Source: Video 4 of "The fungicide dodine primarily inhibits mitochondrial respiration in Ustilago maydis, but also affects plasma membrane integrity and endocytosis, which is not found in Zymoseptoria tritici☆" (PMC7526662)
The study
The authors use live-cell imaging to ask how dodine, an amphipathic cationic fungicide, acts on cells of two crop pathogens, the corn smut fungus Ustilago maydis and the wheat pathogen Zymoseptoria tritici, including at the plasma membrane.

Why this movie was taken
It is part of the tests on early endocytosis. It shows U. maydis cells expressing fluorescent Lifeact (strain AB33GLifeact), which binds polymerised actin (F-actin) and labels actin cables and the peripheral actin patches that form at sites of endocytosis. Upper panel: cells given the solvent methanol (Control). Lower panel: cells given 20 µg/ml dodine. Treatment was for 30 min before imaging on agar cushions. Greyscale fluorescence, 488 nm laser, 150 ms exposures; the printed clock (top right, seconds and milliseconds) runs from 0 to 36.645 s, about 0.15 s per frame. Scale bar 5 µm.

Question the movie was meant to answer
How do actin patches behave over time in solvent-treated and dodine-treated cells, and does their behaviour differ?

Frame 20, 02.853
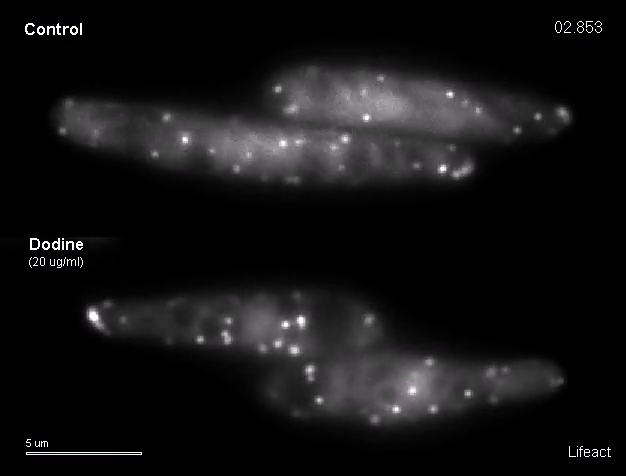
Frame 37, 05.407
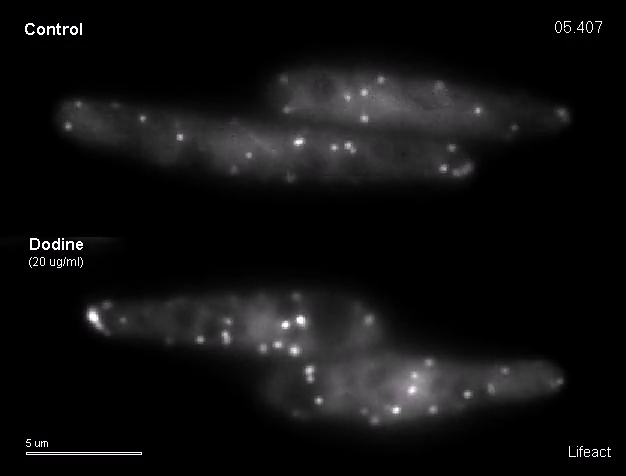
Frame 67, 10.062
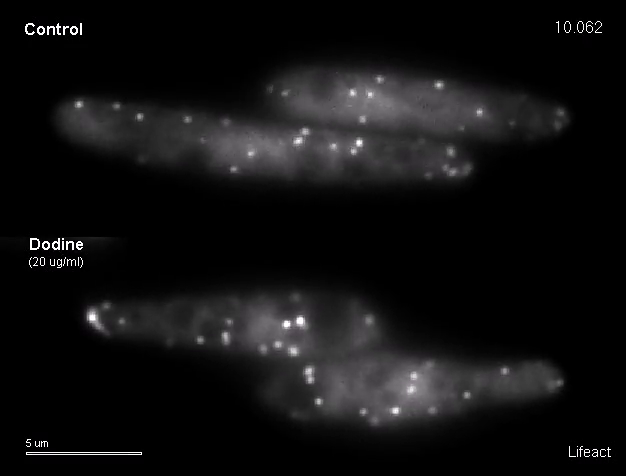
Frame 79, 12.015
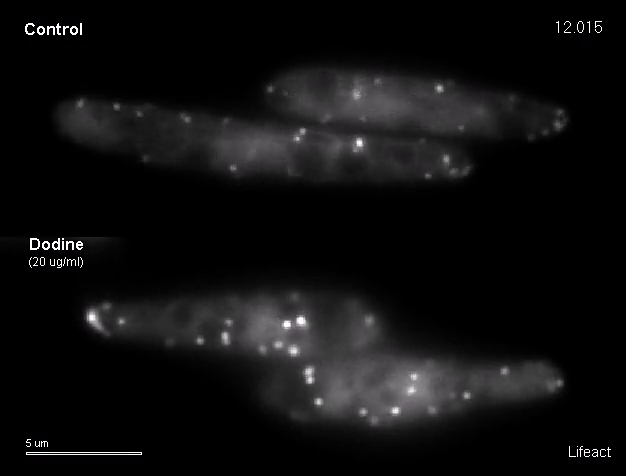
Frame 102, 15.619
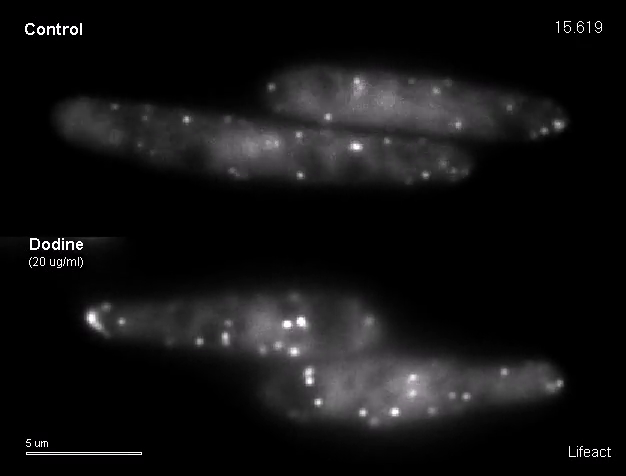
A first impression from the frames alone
Patches that assemble during dodine exposure are also retained, so sites accumulate. Seen: about two patches build at 3-5 s, one at 12-15 s beside a stable patch, and two from about 20 s. All are still recognisable at 36.6 s, and few older patches are lost. Established: fungal actin patches normally last about 10-20 s. Inference: nucleation by Arp2/3 still runs while exit from the assembled state is slow, so each new site joins the delay and patch number should rise with exposure. This differs from a one-off freezing of patches present when the drug arrived. It predicts eventual depletion of free actin or coat proteins, with assembly then slowing.

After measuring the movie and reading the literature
New actin patches also stall; build-up not seen
In one of two dodine-treated smut-fungus cells, five new actin spots formed and stayed put, but new spots were much rarer than in untreated cells and the total number of spots did not rise during the 37-second movie.

Fungal actin patches normally assemble, drive a vesicle inwards, then move and vanish. The first reader saw new patches form and stay in a dodine-treated cell and inferred that sites must accumulate.

The evidence against accumulation comes first. Over 37 s the lower dodine cell is flat (17.4 to 16.2 spots) and the upper one falls (20.0 to 15.4). In strict tracks, five births and four losses leave 30 patches at both ends. The lower cell alone gains two, 14 to 16, and some losses are probably focus loss, so a slow rise is not excluded. The tests that would decide it, z-stacks from before dodine and FRAP, cannot be run here.

The new patches are real but few: five, all in one of two cells, starting at about 2, 2, 10, 19 and 19.5 s and still present at the end. They brighten in place at nearly constant width. Three of five pass a plateau, and one of those later fades to about 60%; the last two are still brightening, so their retention is untested. Some older patches do leave: a wandering cluster early on, and a bright upper-cell patch at 22-27 s.

The control gives the contrast. None of 24 starting patches lasts the movie, against 25 of 30 in dodine, and newborn median life is 12.4 s, near the paper's plotted value. Births are 12-18 times fewer in dodine after removing possible broken tracks, though only 5-11 times fewer with looser tracking. Filling also looks slower, 5.9-12.8 s against a median of 3.4 s, but from five patches in one cell on a rescaled display. If five births per 36.6 s and full retention had held for 30 min, about 250 patches would be expected; about 30 are seen, similar to control (inference).

The paper already states that patches form in dodine and do not disassemble, and its kymograph seems to include a late-starting persistent line and a fading one. Its score defines non-dynamic patches as those visible in the first plane, so newborns are not followed. The accumulation-and-depletion chain is published for yeast lacking fimbrin, with 68 against 20 patches per cell.

What remains new is modest: fewer starts and slower filling alongside arrest, in two cells. The cause, whether actin depletion, energy shortage, membrane change or fimbrin loss, is untested.

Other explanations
1. Steady accumulation, as first proposed: about 15%. For: lower cell 14->16, 5 newborns present at the end, several losses look like focus loss. Against: upper cell 16->14; window counts flat or falling; stock no higher than control after 30 min. 37 s is too short to exclude slow accumulation.
2. New patches only drifted into focus: about 7%. For: 4-5 px lateral drift; some dimming patches broaden. Against: staggered births beside steady patches, nearly constant width.
3. Actin or coat depletion already reached (cause of low births; overlaps the main reading): about 35%. For: fewer starts, slower rise. Against: patch number no greater than control; brightness cannot be compared between panels.
4. Energy shortage slows assembly and disassembly together (overlaps): about 35%. For: mitochondria are affected at lower doses (EC50 0.72 vs 5.95 ug/ml). Against: Z. tritici mitochondria are also affected, yet its patches stay dynamic; no respiration-inhibitor control.
5. Display rescaling reveals faint old patches: about 3%. Against: stable patches stay near level in normalised traces while newborns rise several fold.

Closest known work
PMC7526662 (source, opened). Same: patches form in dodine and stay. Left over: counts of births, losses and number; lower birth rate; slower rise.
PMC6834286 (opened). Budding yeast without fimbrin: lifetime up about 33%, 68 vs 20 patches per cell, slower assembly; authors propose that failed patches last longer, become more numerous and deplete polymerizable actin, slowing assembly. This is essentially the first reader's mechanism and prediction. Differs: gene loss, another yeast, turnover persists; here near-complete arrest and no raised number, in two cells.
PMC4114835 (opened): low latrunculin inhibits movement of Sla1, Sla2 and Sac6; a general precedent for stalled sites.
PMC6977972 (search opening only): actin molecules turn over faster than the patch; relevant to a FRAP test.
Nine searches showed no other dodine patch study.

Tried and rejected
Accumulation by counting at four thresholds: no net rise in either dodine cell at any. Whole-panel drift returned zero because the printed label lay in the crop; redone without labels. Loose tracks were fragmented in all panels; births were recounted with strict criteria and a broken-track filter. Detector-ratio rise time (8.0 vs 3.7 s, p=0.006) was replaced by fixed-aperture flux, which agrees in direction. Newborn width compared with dimming patches for focus entry. Searches on energy depletion did not settle the cause. The first tracking script ran out of memory.

